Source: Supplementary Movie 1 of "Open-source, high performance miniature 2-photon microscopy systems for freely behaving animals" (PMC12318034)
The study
The authors build a head-mounted 2-photon microscope of about 4 g and test it by recording calcium signals in the brains of freely moving mice.

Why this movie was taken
It is the test in hippocampal area CA1. Neurons of the pyramidal layer express the calcium sensor GCaMP7f from a virus (grey, brighter when calcium rises) and are imaged through a window implanted after removing overlying cortex. Top left: microscope image, motion corrected, with about 1 s rolling average and about 0.5 s maximum projection. Top right: camera view from above of the mouse in a chamber of about 38 x 28 cm, with its tracked path overlaid, coloured by speed. Middle: calcium traces from individual regions of interest. Bottom: speed (cm/s). Traces build up over time. The printed clock runs from 1.16 to 1431.31 s, so playback is probably sped up. No scale bar; the field in free-behavior experiments was about 308 x 308 µm.

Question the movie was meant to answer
What can be seen of the CA1 cells and their calcium signals while the mouse moves around, and how does the image behave over the session?

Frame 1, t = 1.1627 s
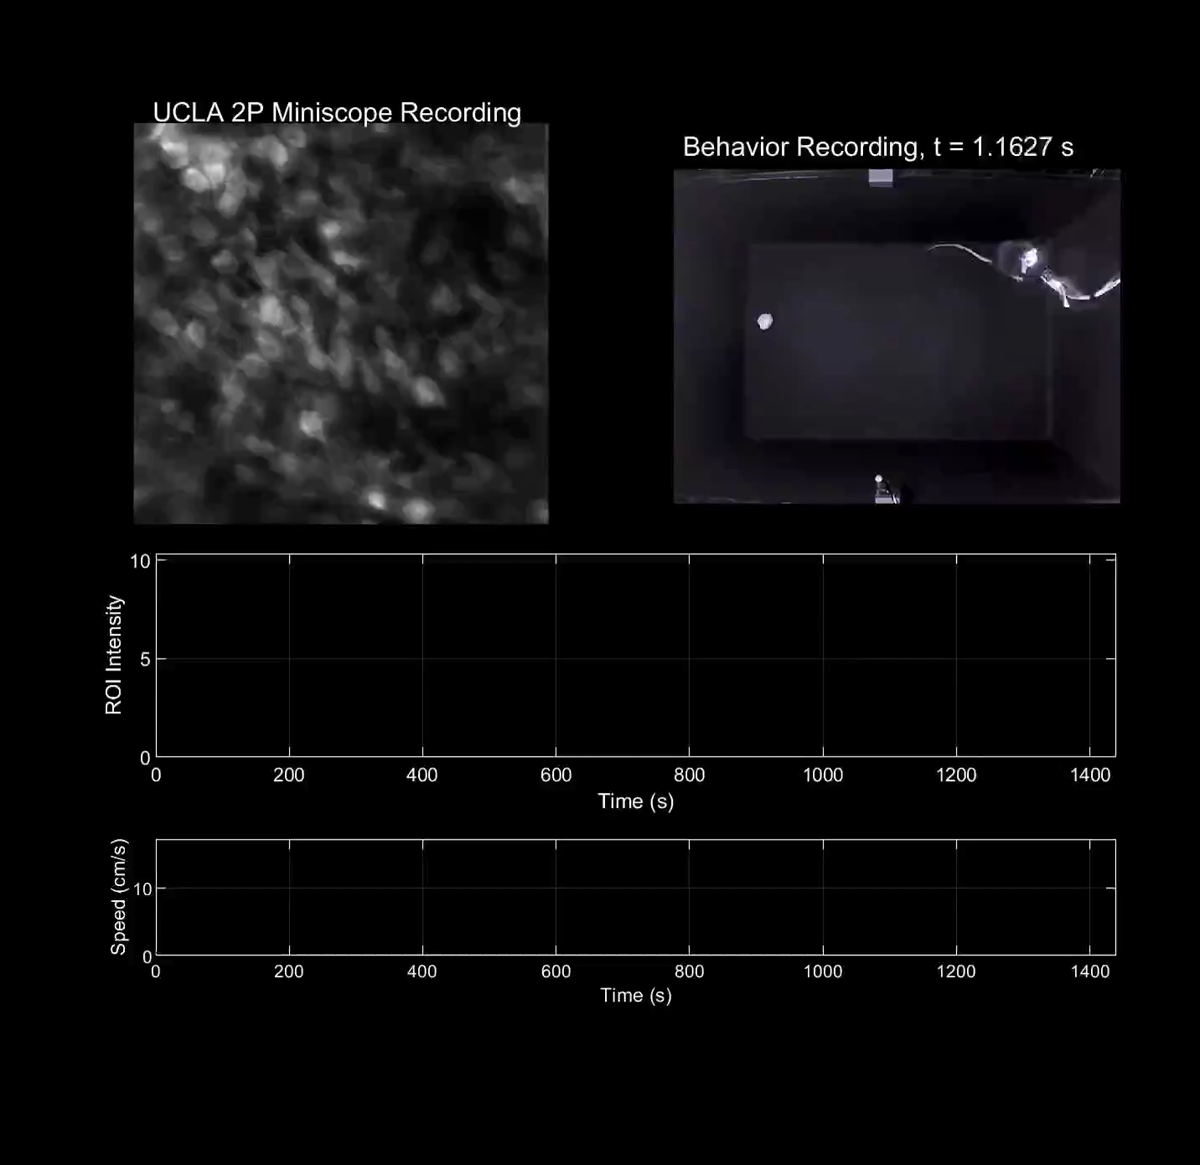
The pyramidal cells of hippocampal CA1 lie packed in a thin sheet, here viewed from above through a window that replaces the overlying cortex. They receive input mainly from CA3 and entorhinal cortex. In other work, many fire as place cells, in bursts when the animal crosses a particular spot, while most of their neighbours stay nearly silent. Each burst opens voltage-gated calcium channels, and GCaMP7f brightens as it binds the calcium, then fades over a fraction of a second to seconds, so it reports bursts better than single spikes. The experiment asks whether such signals can be followed cell by cell while the mouse carries the microscope.

At the start, the sheet shows crowded round to oval somata, roughly 10 to 20 µm across if the field is about 308 µm, as expected for pyramidal cells. Most glow dimly, while a cluster in one corner and a few scattered cells are brighter. One frame cannot separate recent firing from stronger viral expression or better focus. The darker patches are probably vessels, poorly expressing tissue or places where the curved layer leaves the focal plane. The mouse is near a corner of the chamber, and both traces are still empty, so no link between activity and movement can yet be read.

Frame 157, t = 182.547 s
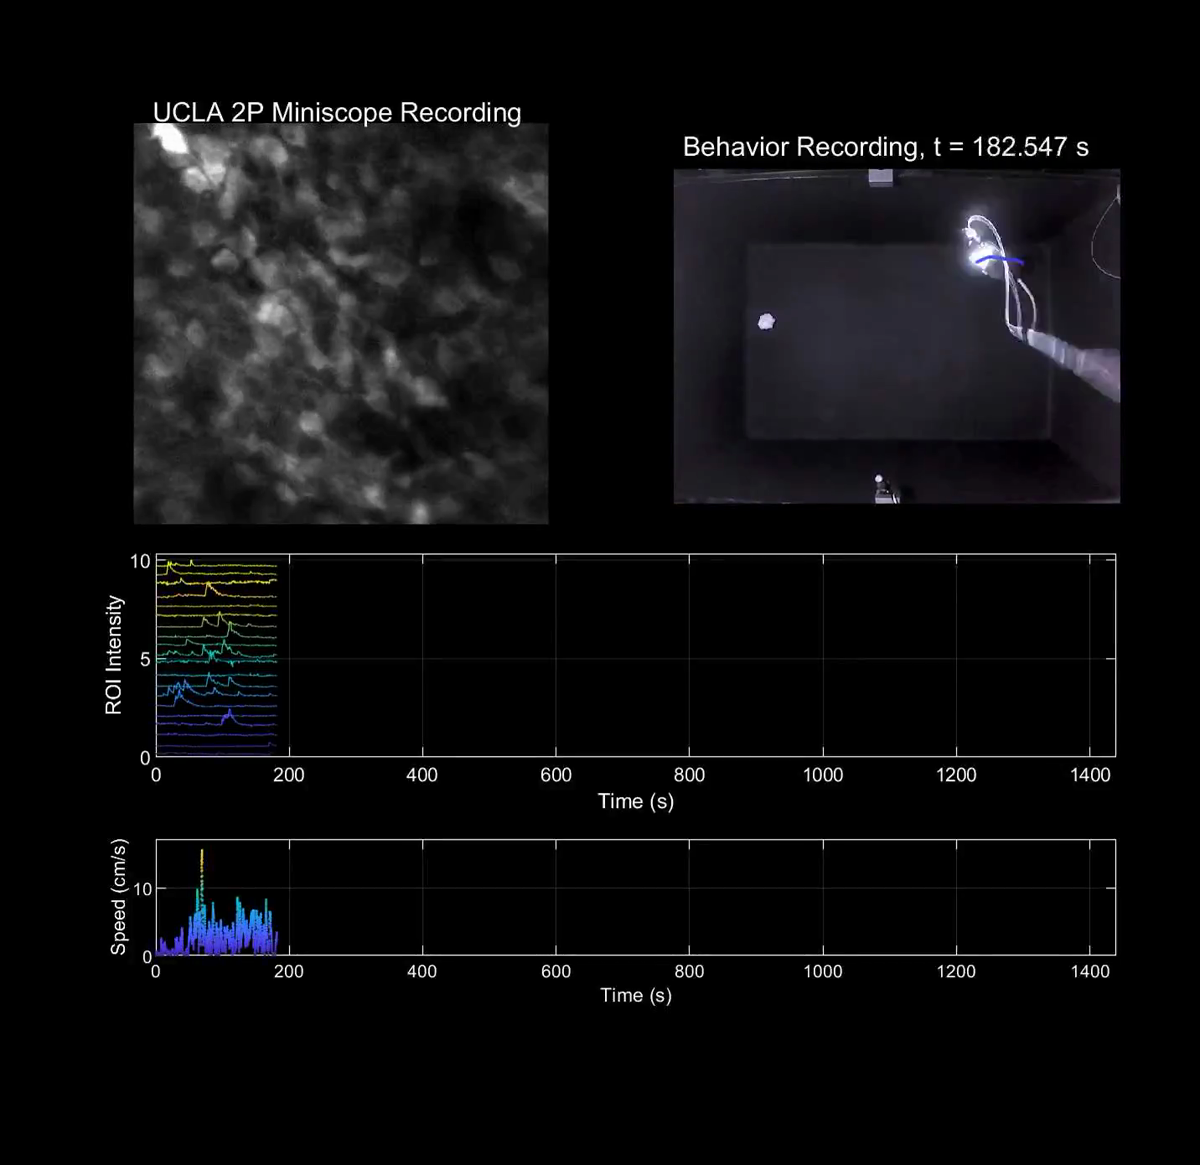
Individual CA1 pyramidal cells fire in separate episodes while most of their neighbours stay at baseline, the sparse activity expected of this layer. One soma lights up by about 18 s and a distant one by about 29 s; both glow strongly near 36 s and then fade. From about 74 s a cell next to the first takes over with others nearby, and it is mostly dim by 126 s. Between 109 and 116 s a wider group follows, as several scattered somata and part of the corner cluster brighten within seconds. The traces agree: 13 of 20 regions rise by 120 s, at staggered times. Isolated flares usually take about 4 to 8 s to lose half their signal, and some last 10 to 30 s. GCaMP7f half-decays of about 0.3 s are reported elsewhere (PMC10060165), so repeated bursting, prolonged calcium elevation or calcium buffering by the sensor is likely.

Running speed alone does not explain this: the first cells respond while the mouse barely moves, one of them before a hand reaches in at about 33 s, yet large flares become scarce after 120 s despite continued walking. Place, arousal or handling could contribute. Many somata remain recognisable in the same positions, so the same cells stay in view.

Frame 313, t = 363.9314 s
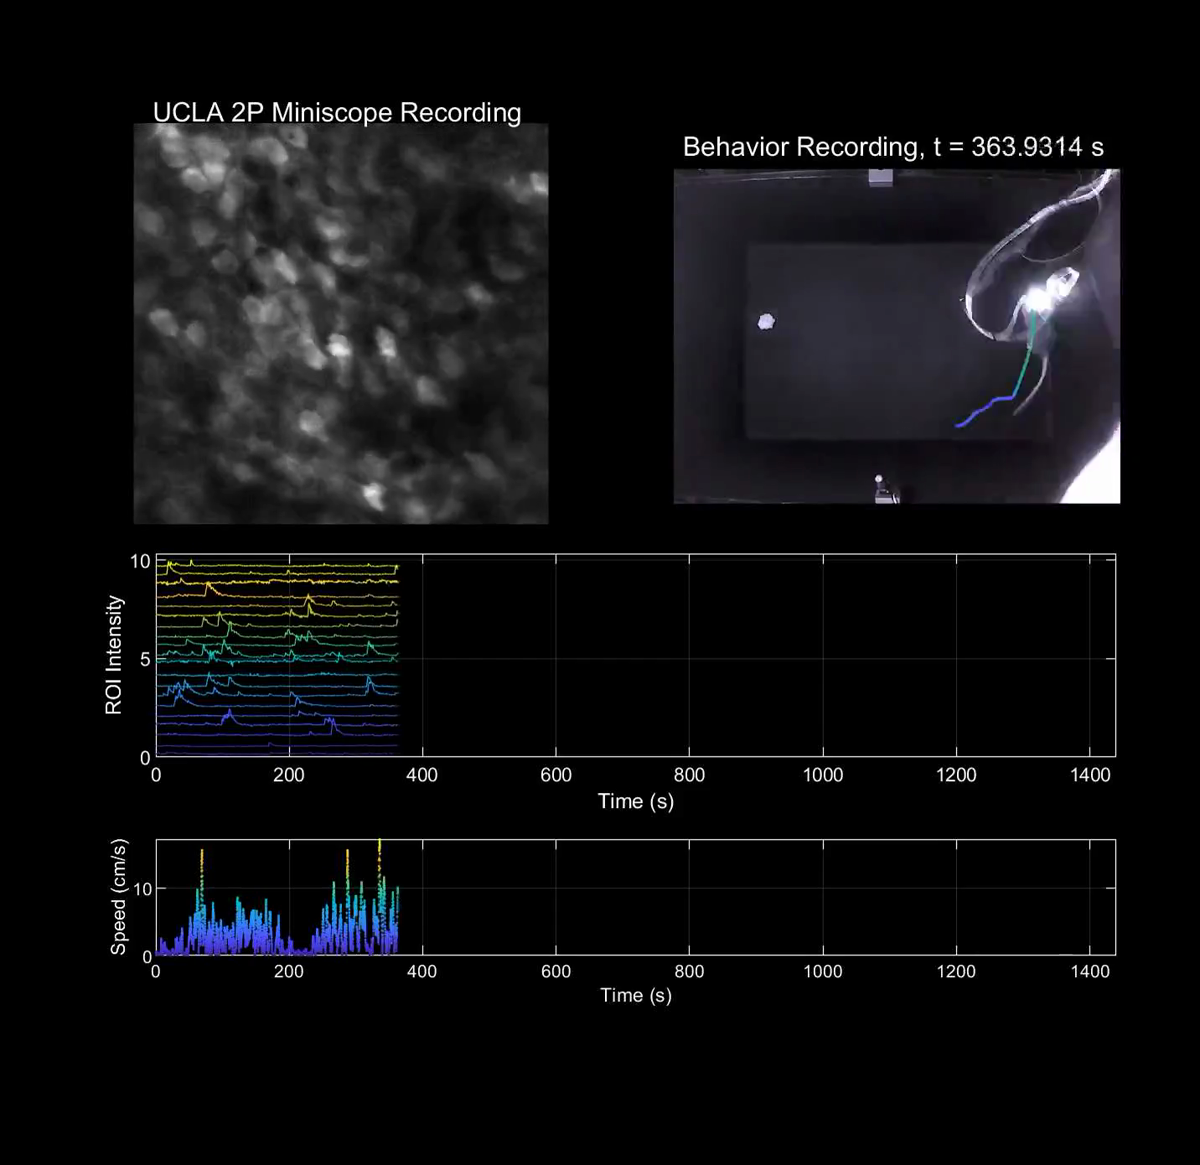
CA1 stays busy when the mouse stops. From about 190 to 240 s it hardly moves, yet flares start across the field at roughly 30 per minute, as in the quiet first 50 s and more often than in the walk between (about 22). Two distant somata are bright at 214 s, one still partly bright at 242 s. In other work, CA1 cells fire during pauses in sharp-wave ripples or when the animal rests in their place field; a field occupied for tens of seconds could explain the longer events, but these data cannot decide.

As the mouse then crosses the chamber, different cells take over: a soma about 40 µm from one active at 214 s peaks near 276 s and a corner cell near 304 s. A strong group event follows at 315 to 325 s. The mouse reaches a corner and pauses, and at least six widely separated somata flare within about 7 s, with several traces rising together. Steady neighbours barely change, so calcium entry rather than refocusing explains it. Synchronous CA1 ensembles are known in both immobility and running (PMC12517686), but sampling here is too slow to show a single shared burst.

The field blurs near 304 to 311 s and again near 332 s, then sharpens by 346 s. Near 360 to 364 s a few somata brighten while steady neighbours do not, so that rise is probably real calcium too.

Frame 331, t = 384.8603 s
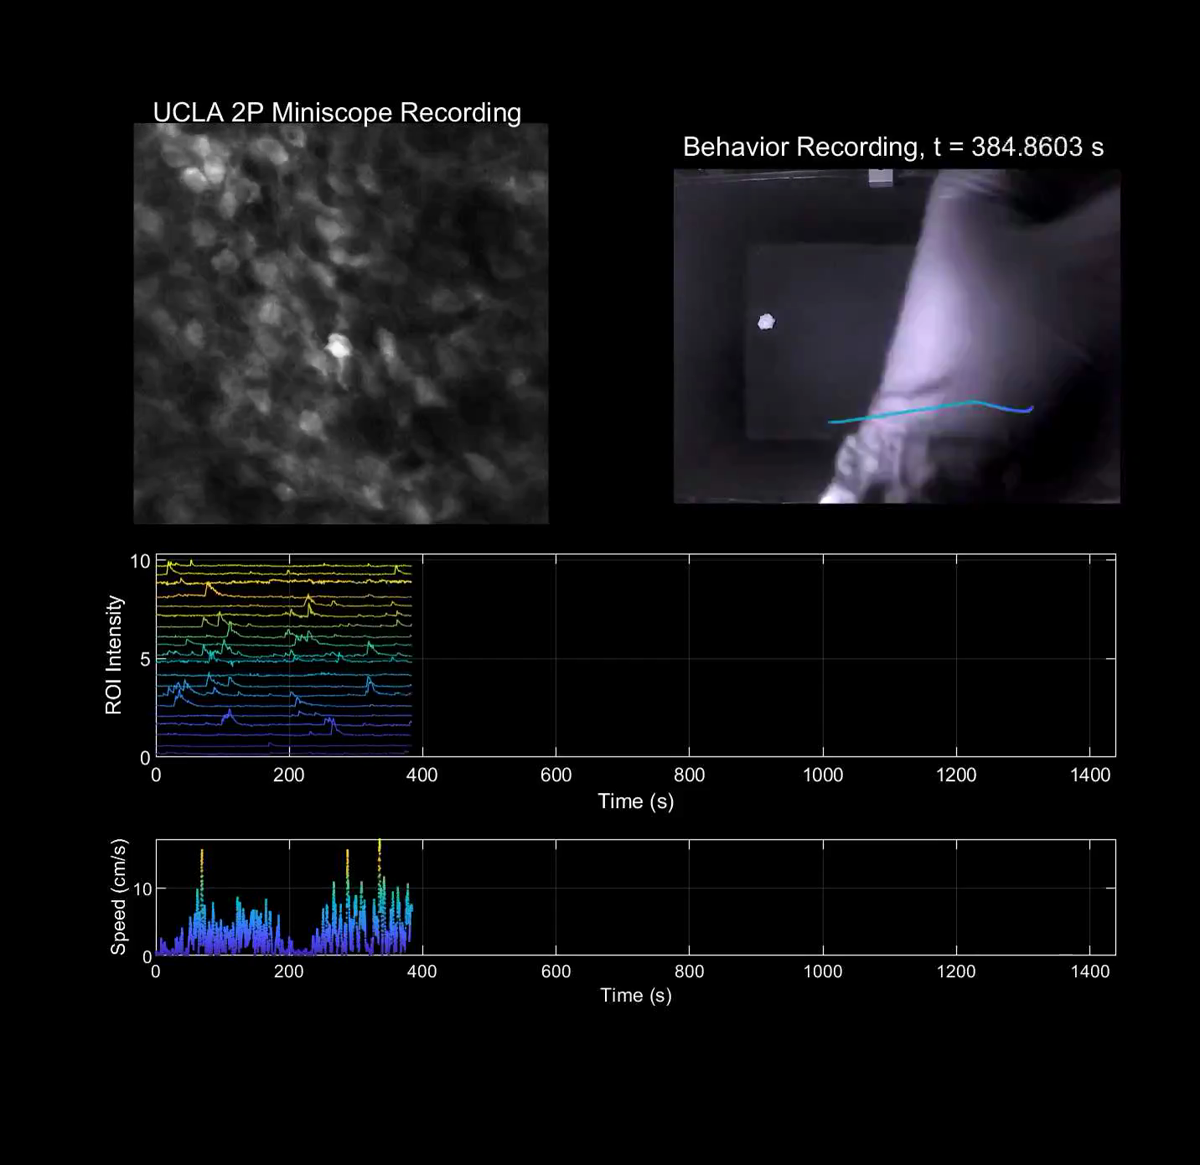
CA1 activity passes from one cell to another as the mouse loops through the chamber, and one soma becomes active twice. That soma, near the centre of the field, is bright at 364 s, just after the mouse has passed through one end of the chamber. It fades by 371 s as the animal follows a wall to the opposite end. There, at 374 s, a corner-cluster cell lights up instead, then dims as the mouse turns back. The central soma begins to recover at 381 s, with the mouse back near its earlier route, and is the brightest cell by 385 s.

This is the first revisit that hints at a place field, in which spatial input drives a burst and calcium entry. One return is weak evidence, and an arm is in view at both peaks, so handling or arousal could also contribute.

The soma active with it at 364 s does not brighten comparably on the return, and the corner cell rises while most neighbours stay dim. Cell-specific calcium changes therefore probably dominate here, although mild blurring in between leaves a focus contribution possible.

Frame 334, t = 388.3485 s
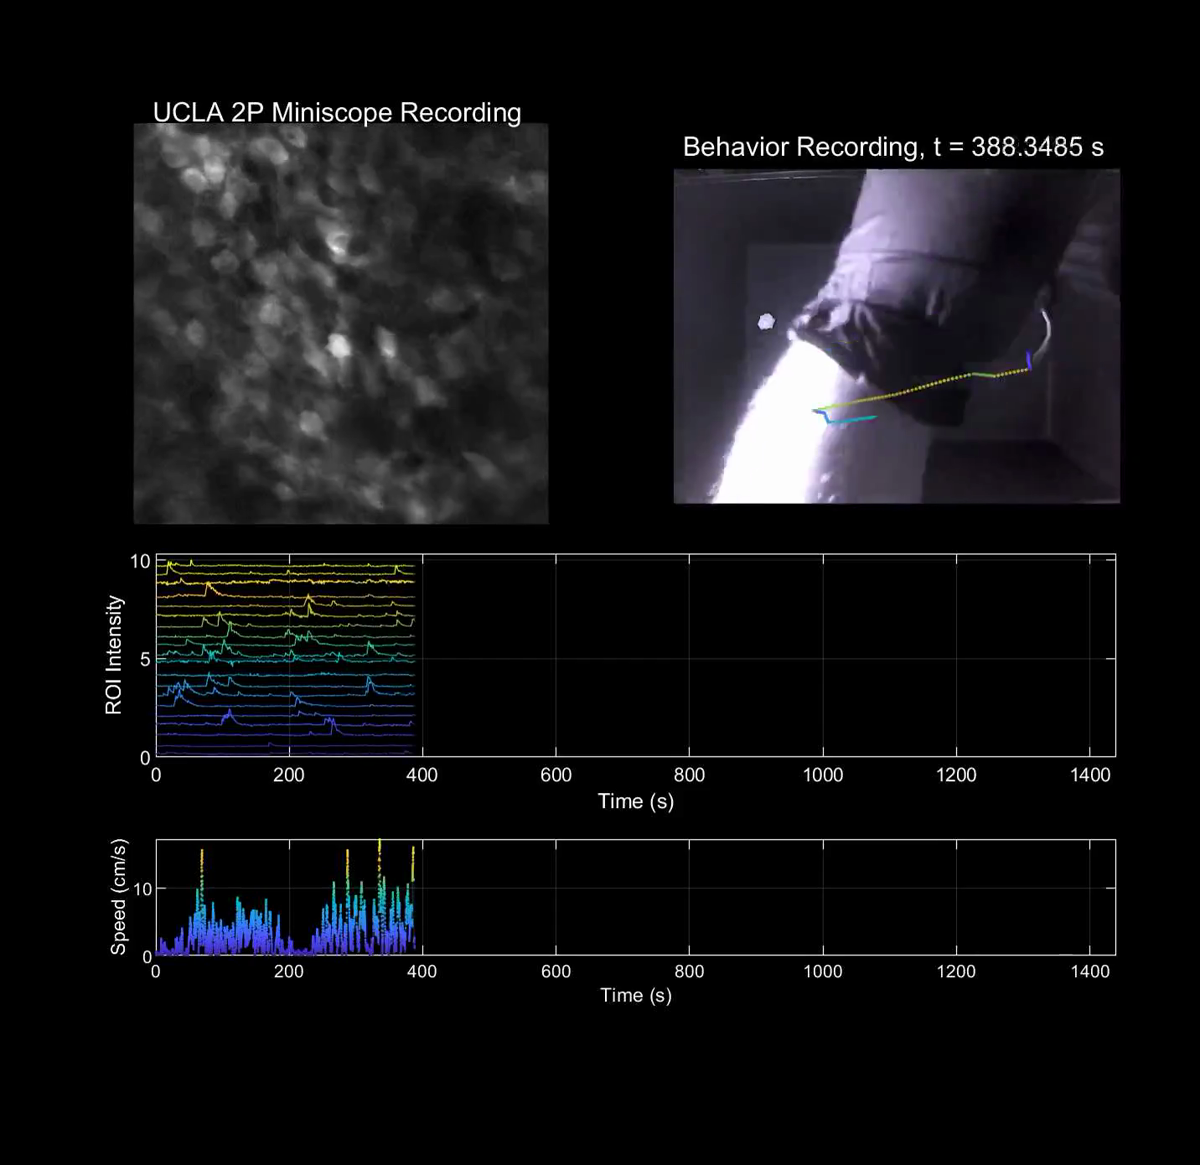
The central CA1 soma keeps about nine tenths of its calcium rise through these 3.5 s. Isolated flares earlier in the session usually took about 4 to 8 s to lose half, so the cell is probably still bursting or has only just stopped. Two more pyramidal cells join it: one farther up the layer brightens clearly, and a close neighbour brightens more modestly. The rest of the sheet, including the corner cluster, changes little and stays about as sharp, which favours calcium entry in these few cells over a focus shift.

What drives them is unclear. A gloved hand now reaches across the chamber and hides most of the mouse, so handling or arousal could contribute as well as place. The speed peak of about 16 cm/s may not be real running, because the path beneath the arm is nearly straight and was probably filled in or mistracked.

The earlier place-field hint is weakened as well, since the arm already covered much of the animal's route at 385 s.

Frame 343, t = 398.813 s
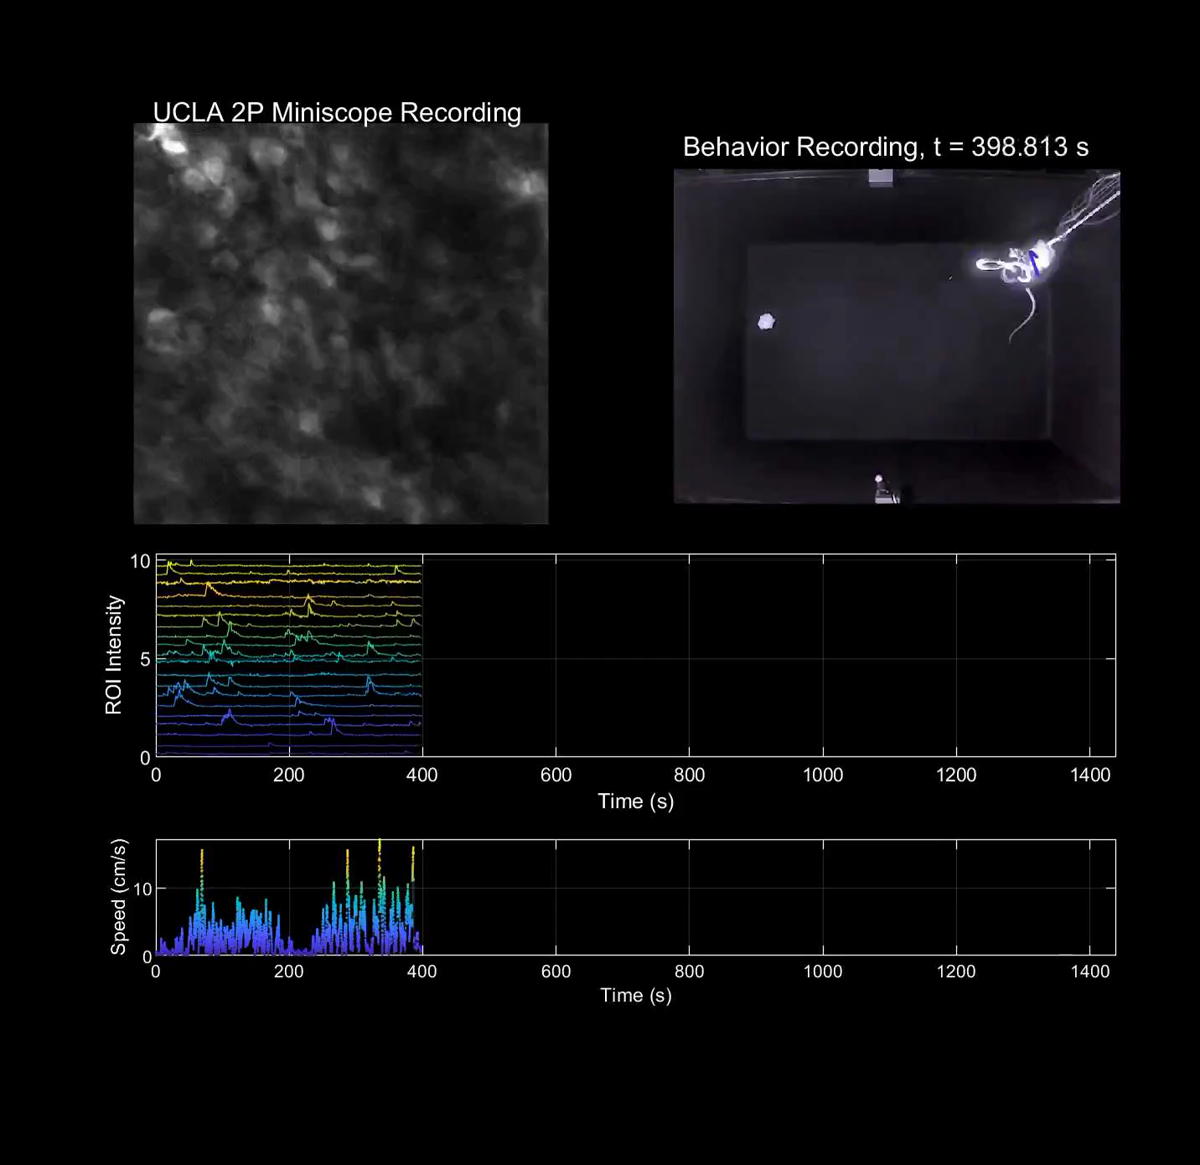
The central CA1 soma and its two companions lose calcium in turn. By 392 s the central soma has dropped about a third and its upper companion about half, while the weaker neighbour has changed little and the rest of the sheet stays sharp. By 395 s all three are fading, and by 399 s they are back near baseline. Pumps and exchangers are probably clearing the calcium and GCaMP7f releasing it, so a fall over about 10 s fits firing that has ended. The arm is still in the chamber at 392 and 395 s, so its presence alone does not sustain their activity; place, a particular touch or arousal remains possible.

By 399 s the hand has gone, and the mouse, having moved only slowly, sits near a chamber corner. The whole field drops by about a quarter in one step and blurs, probably a shift or tilt of the focal plane, and this removes part of the three cells' last signal. A corner-cluster soma nevertheless climbs steadily from 392 to 399 s, against the general fall, so it probably has real calcium entry. A patch at one edge of the layer merely keeps its brightness while the rest dims, so its rise is less certain.

